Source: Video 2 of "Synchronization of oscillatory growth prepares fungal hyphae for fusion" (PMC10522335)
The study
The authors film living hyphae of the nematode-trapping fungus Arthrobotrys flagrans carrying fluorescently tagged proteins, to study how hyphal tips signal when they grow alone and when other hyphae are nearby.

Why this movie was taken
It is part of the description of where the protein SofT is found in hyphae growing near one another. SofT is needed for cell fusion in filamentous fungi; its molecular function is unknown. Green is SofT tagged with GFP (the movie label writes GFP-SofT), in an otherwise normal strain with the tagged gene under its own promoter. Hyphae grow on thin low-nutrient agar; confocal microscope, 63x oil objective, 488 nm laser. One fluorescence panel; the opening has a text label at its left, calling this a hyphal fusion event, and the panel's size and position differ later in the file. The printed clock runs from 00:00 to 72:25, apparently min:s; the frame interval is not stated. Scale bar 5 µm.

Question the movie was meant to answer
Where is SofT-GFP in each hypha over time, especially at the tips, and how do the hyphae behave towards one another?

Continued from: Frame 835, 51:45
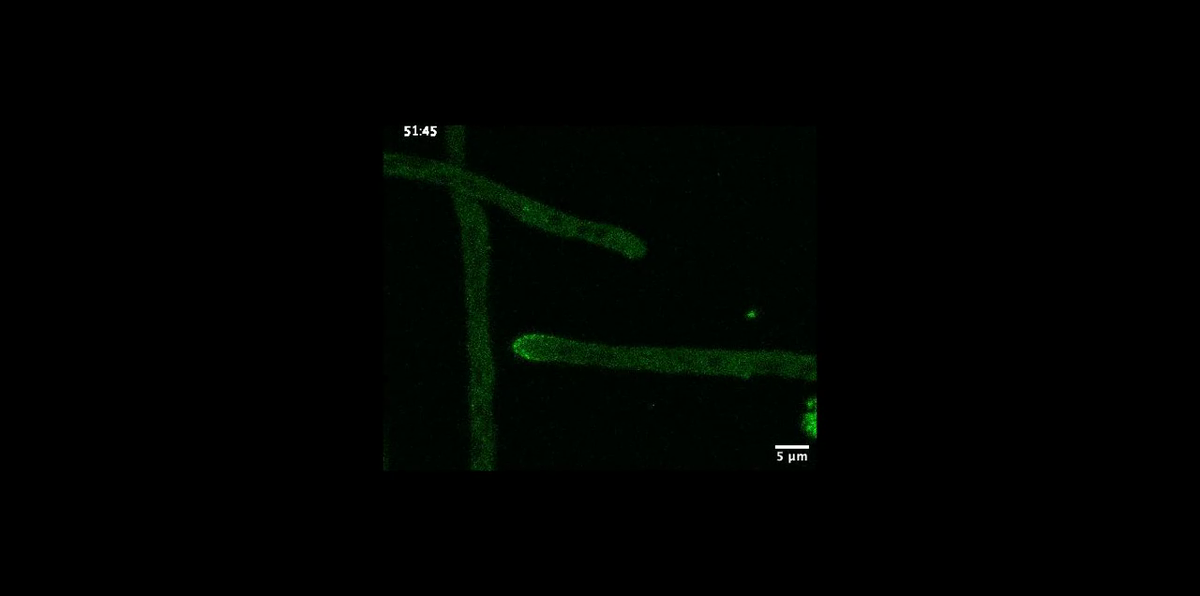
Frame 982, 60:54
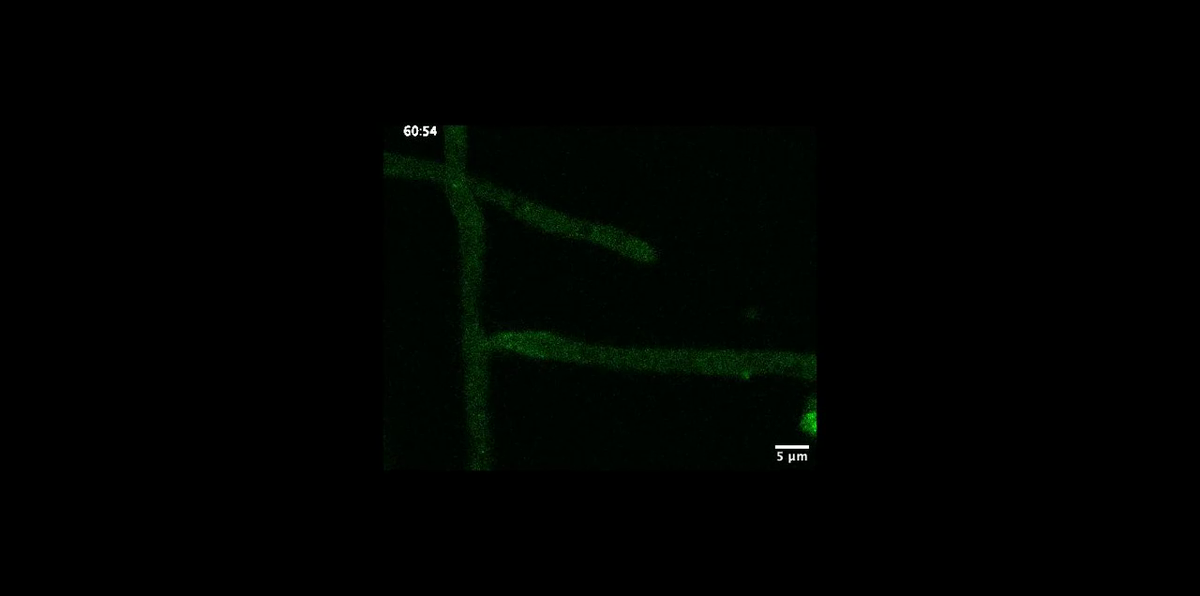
The right-hand hypha meets the lower hypha's flank after the two have passed SofT back and forth for several rounds. The tip holds its strongest caps near 52:00, 53:07 and 55:07, and the flank directly opposite brightens about 45 s after each, near 52:44, 53:59 and 55:52, as the tip's cap fades. With a cycle of just under 2 min, that is close to alternation, as SO does in interacting *Neurospora* germlings, though there each cell holds it for 4 to 6 min (PMC13075794). Weaker rounds follow: the tip near 56:45 and 58:52, the flank around 57:45 to 58:22 and again near 59:15. Repeated, opposite changes in two cells within one view cannot be a focus effect, so reciprocal signalling is now well supported.

The tip sharpens, narrows in front of a swollen subapical region and advances about 2 µm, while the flank bulges toward it; they touch at about 58:30 to 59:20, with SofT on both sides. By 60:54 a tapered bridge joins them. The plane is drifting out of focus from about 55 min, so the amount of SofT at the contact cannot be judged by the end. Adhesion is likely; an open pore is not resolved.

The upper tip adds about 1.5 µm and pulses strongly near 52:22, 54:22, 56:37 and 58:52, keeping its slower beat.

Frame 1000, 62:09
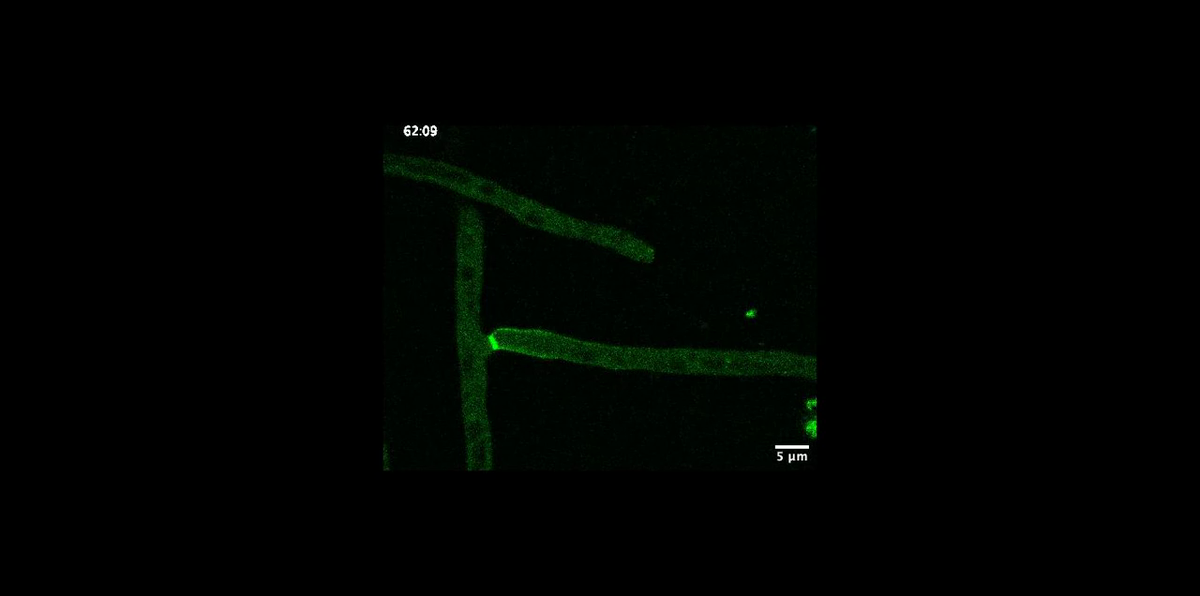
The right-hand tip and the lower hypha now hold SofT in a compact plate about 2 to 2.5 µm wide where they meet, far brighter than the cytoplasmic pool. The plate lies between the blunt tip and a short peg on the opposite flank, so the flank may have grown out to meet its partner. SofT also thinly outlines the tip's flanks. This suits recruitment to the contact for adhesion or wall remodelling, as in *Neurospora*, where SO gathers at fusion points. A straight plate suggests the boundary has not fully opened. Both cells carry the tag, so either could supply it.

Its timing is uncertain: the focal plane shifts between 61:54 and 62:09, sharpening organelles and bringing debris on the agar back into view, so the plate may have formed earlier, while the contact was out of focus. The same shift hides the lower hypha's far side while the upper hypha continues unbroken, again supporting crossing.

The upper tip gathers SofT strongly around 61:15, the next beat of its own rhythm.

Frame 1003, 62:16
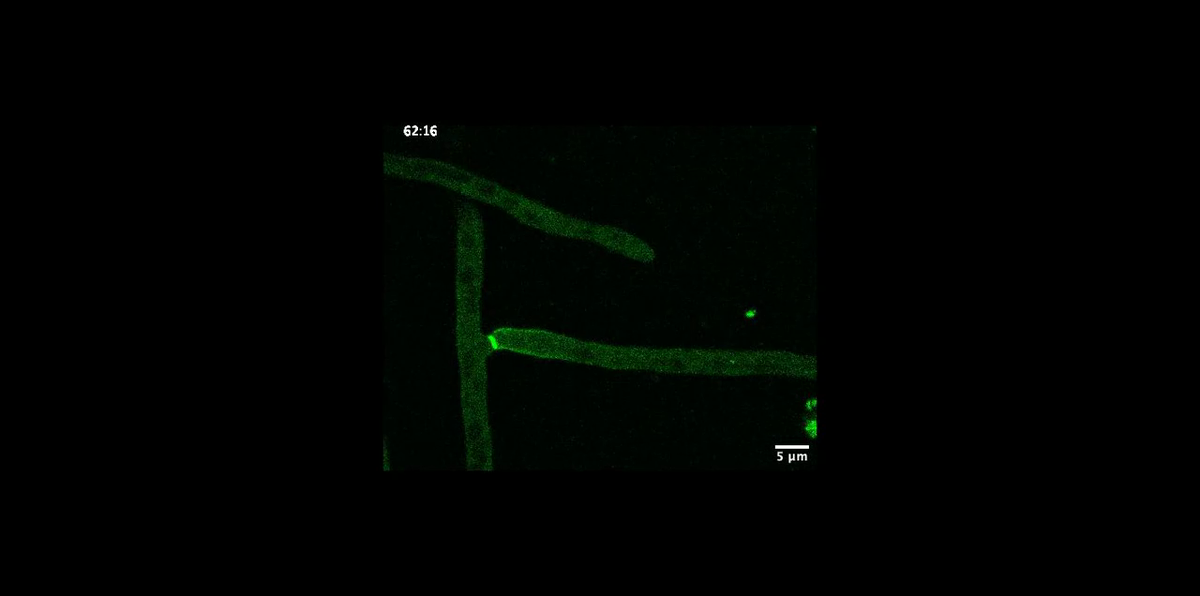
The joined hyphae keep SofT locked in place at their contact. Over 7 s the plate between the right-hand tip and the peg on the lower hypha's flank stays the same width, position and brightness, still as a straight, unbroken band, and the thin SofT outline along the tip's flanks persists too. Finding the plate twice shows that it is not a one-frame fluctuation, but 7 s is far shorter than the earlier 2 to 2.5 min cycles, so this cannot yet tell a stable fusion-site assembly from the peak of another pulse.

The cytoplasm on each side still looks separate: no gap opens in the plate, and no organelle is seen crossing it, so a pore remains unproven. The dark organelles have shifted or faded slightly in all three hyphae, through ordinary cytoplasmic movement or a small focus change. The upper tip does not measurably advance and shows no SofT cap.

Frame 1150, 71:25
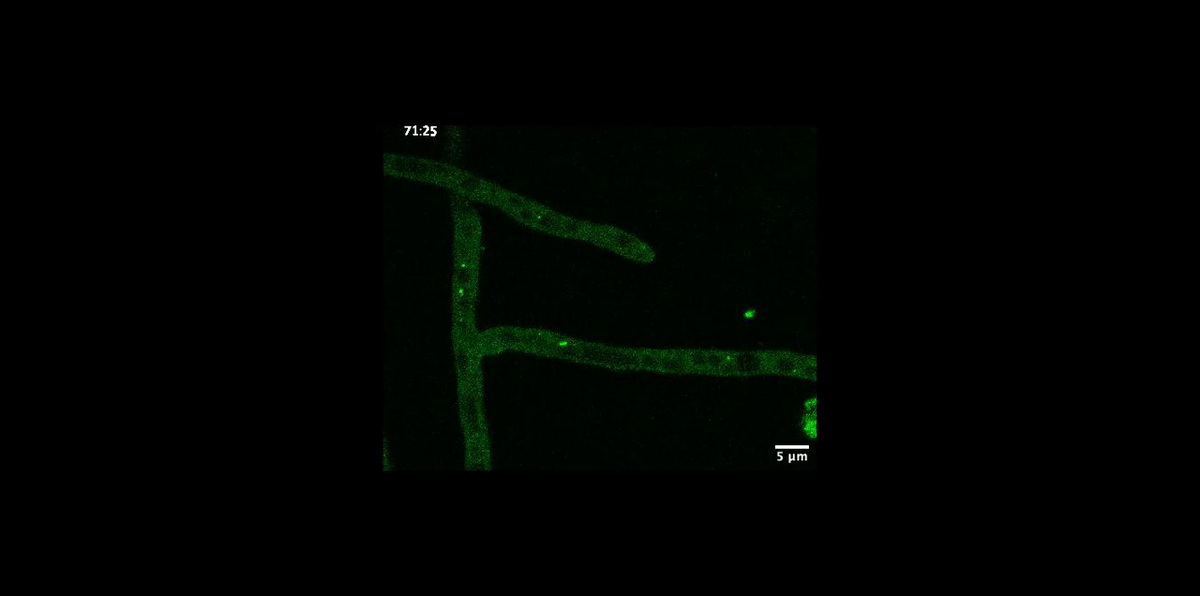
The right-hand and lower hyphae open the boundary between them. SofT holds its plate at their contact, steady until about 65:30, and the plate then breaks from the middle: it thins at 65:46, shows a gap by 66:00, and is left as two remnants at the edges of the neck at 66:08, which fade by about 67:00. A hole that starts centrally and leaves a rim is what a widening fusion pore should look like. Even GFP then runs through a neck 2 to 3 µm wide, with no dividing line through 71:25. GFP in both partners still cannot prove mixing, and SofT could have left an intact boundary, but this sequence makes fusion likely.

While the plate stands, the two cells keep alternating elsewhere. SofT outlines the right-hand hypha's sides near 63:16, 64:38 and 65:53, and the lower hypha's side walls in between, near 63:46 and 65:23, so the cycle is now only about 60 to 80 s and touching has not ended it. The clear alternation stops as the plate opens, as expected if two oscillators become one cytoplasm.

From about 67 min, bright SofT dots become prominent in both partners and move. The unfused upper hypha already carries one while the plate is intact, so fragments of the plate cannot explain them all; stress or ageing may contribute. The upper tip stops extending and its apical pulses fade after about 63 to 65 min.

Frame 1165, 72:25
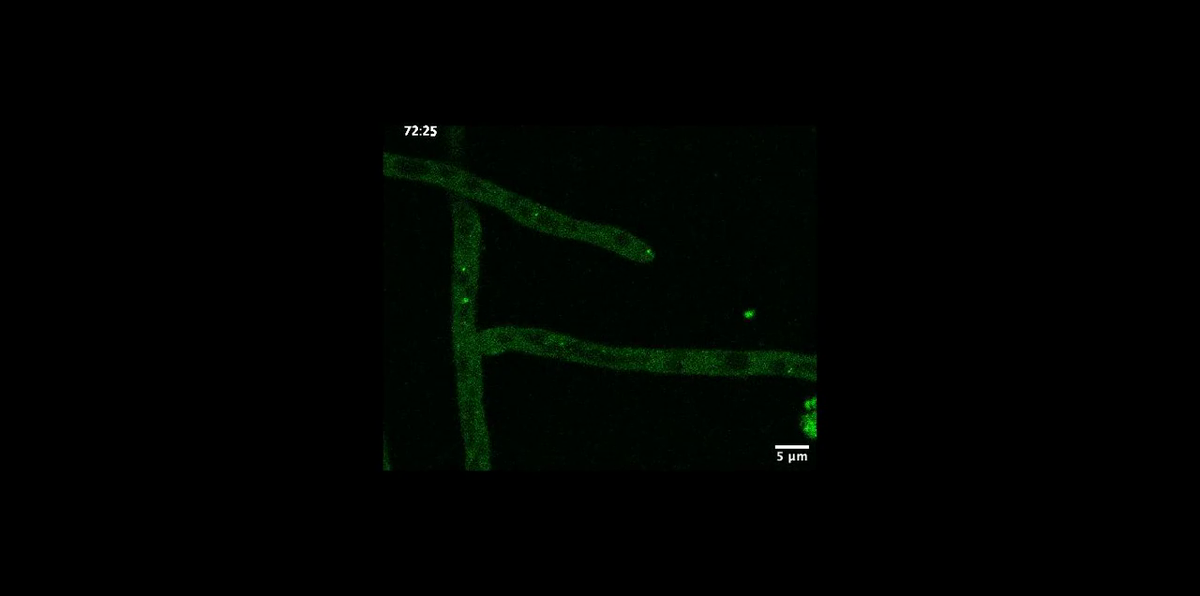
The right-hand and lower hyphae still look joined. Even SofT runs through their neck with no dividing plate, now for more than 5 min since the plate was lost, which supports fusion and completed SofT release. No dot or organelle is seen crossing the neck, so cytoplasmic continuity remains unproven.

The remaining bright dots are mobile and change shape. In the right-hand hypha, a compact dot drifts about 2 µm toward the junction and becomes a small cluster by 71:55, then is gone from that site at 72:10, when other dots show farther back. A dot in the lower hypha also shifts about 1.5 µm toward the junction and then stalls. Cytoplasmic flow or cytoskeletal transport could do this, but sampling cannot track each dot reliably.

The unfused upper hypha gains a speck near its apex from 71:55, without a cap or visible extension. This weakens the idea that the dots are simply plate fragments; aggregates or SofT-bearing structures not tied to fusion are at least as likely.

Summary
Hyphae extend by tip growth and join networks by signalling, contact and local wall opening. SofT moves reversibly between a cytoplasmic pool and the cortex during this process, and here it does so rhythmically. The right-hand tip loaded and released SofT from 00:37 on, when its nearest visible neighbour was over 30 µm away, with 15 bursts by 32:04, about 2.25 min apart. The lower hypha touched the upper one's flank at about 10:54–11:46, pushed it aside and crossed it without lasting SofT recruitment or visible fusion.

As the right-hand tip neared the lower hypha, its growth slowed from about 1 to 0.3 µm/min and the facing flank began pulsing on the same beat, faintly from about 34 min and clearly from 48:29. Both quickened to just under 2 min. By 52:00–55:52 tip and flank took turns, and they touched at about 58:30–59:20. A SofT plate, in view from 62:09, opened from its middle at 65:46–66:08, leaving an even neck through 72:25, probably a fusion.

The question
The movie answers this largely. SofT is cytoplasmic between bursts (00:00, 15:39), cortical at the right-hand tip during them (07:23, 21:00, 44:13), on the opposite flank as the tip approaches (48:29–58:22), then concentrated at the junction (62:09–65:38). The upper tip pulses too, clearly from about 36 to 63 min (45:36, 54:22).

One pair crosses and another joins. Tip and flank share a period, with the flank about 45 s behind, overlapping at 50:10 but close to alternation by 55 min; after contact the two cells' side walls still alternate, every 60–80 s (63:16–65:53). The upper tip keeps about 2.2 min and drifts in phase, so it is not coupled. The joining tip grew nearly straight, so homing is not shown. Refocusing at 33:12 and 62:09 limits timing there, and cytoplasmic mixing is unproven because both partners carry GFP.

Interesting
1. The right-hand tip cycles SofT while far from visible partners, and in another movie of this study a tip filmed with no neighbour in view pulses about every 2.6 min. An intrinsic oscillator that broadcasts or searches is likely; in *Neurospora*, a SO partner, EOP-1, also oscillates in isolated germlings (PMC13075794). I am confident of the rhythm, less of its purpose. Blocking MAP kinase activity in solitary hyphae could test what drives it.

2. The lower hypha crosses one neighbour without pulsing SofT, yet later joins another after many shared cycles. Coupled oscillation may be needed for a contact to become a fusion. Crossing is well supported, this explanation is a guess. Many contacts could be scored for earlier coupling, with three-dimensional imaging.

3. A mature flank takes up the tip's rhythm, quickens with it and forms a short peg, suggesting that a diffusible cue can create a fusion site away from a growing apex. I am confident of the shared rhythm, less of the cue. Testing could bring *sofT*-deleted tips near tagged flanks, or pair differently coloured SofT strains; free fluorescent proteins would test mixing.

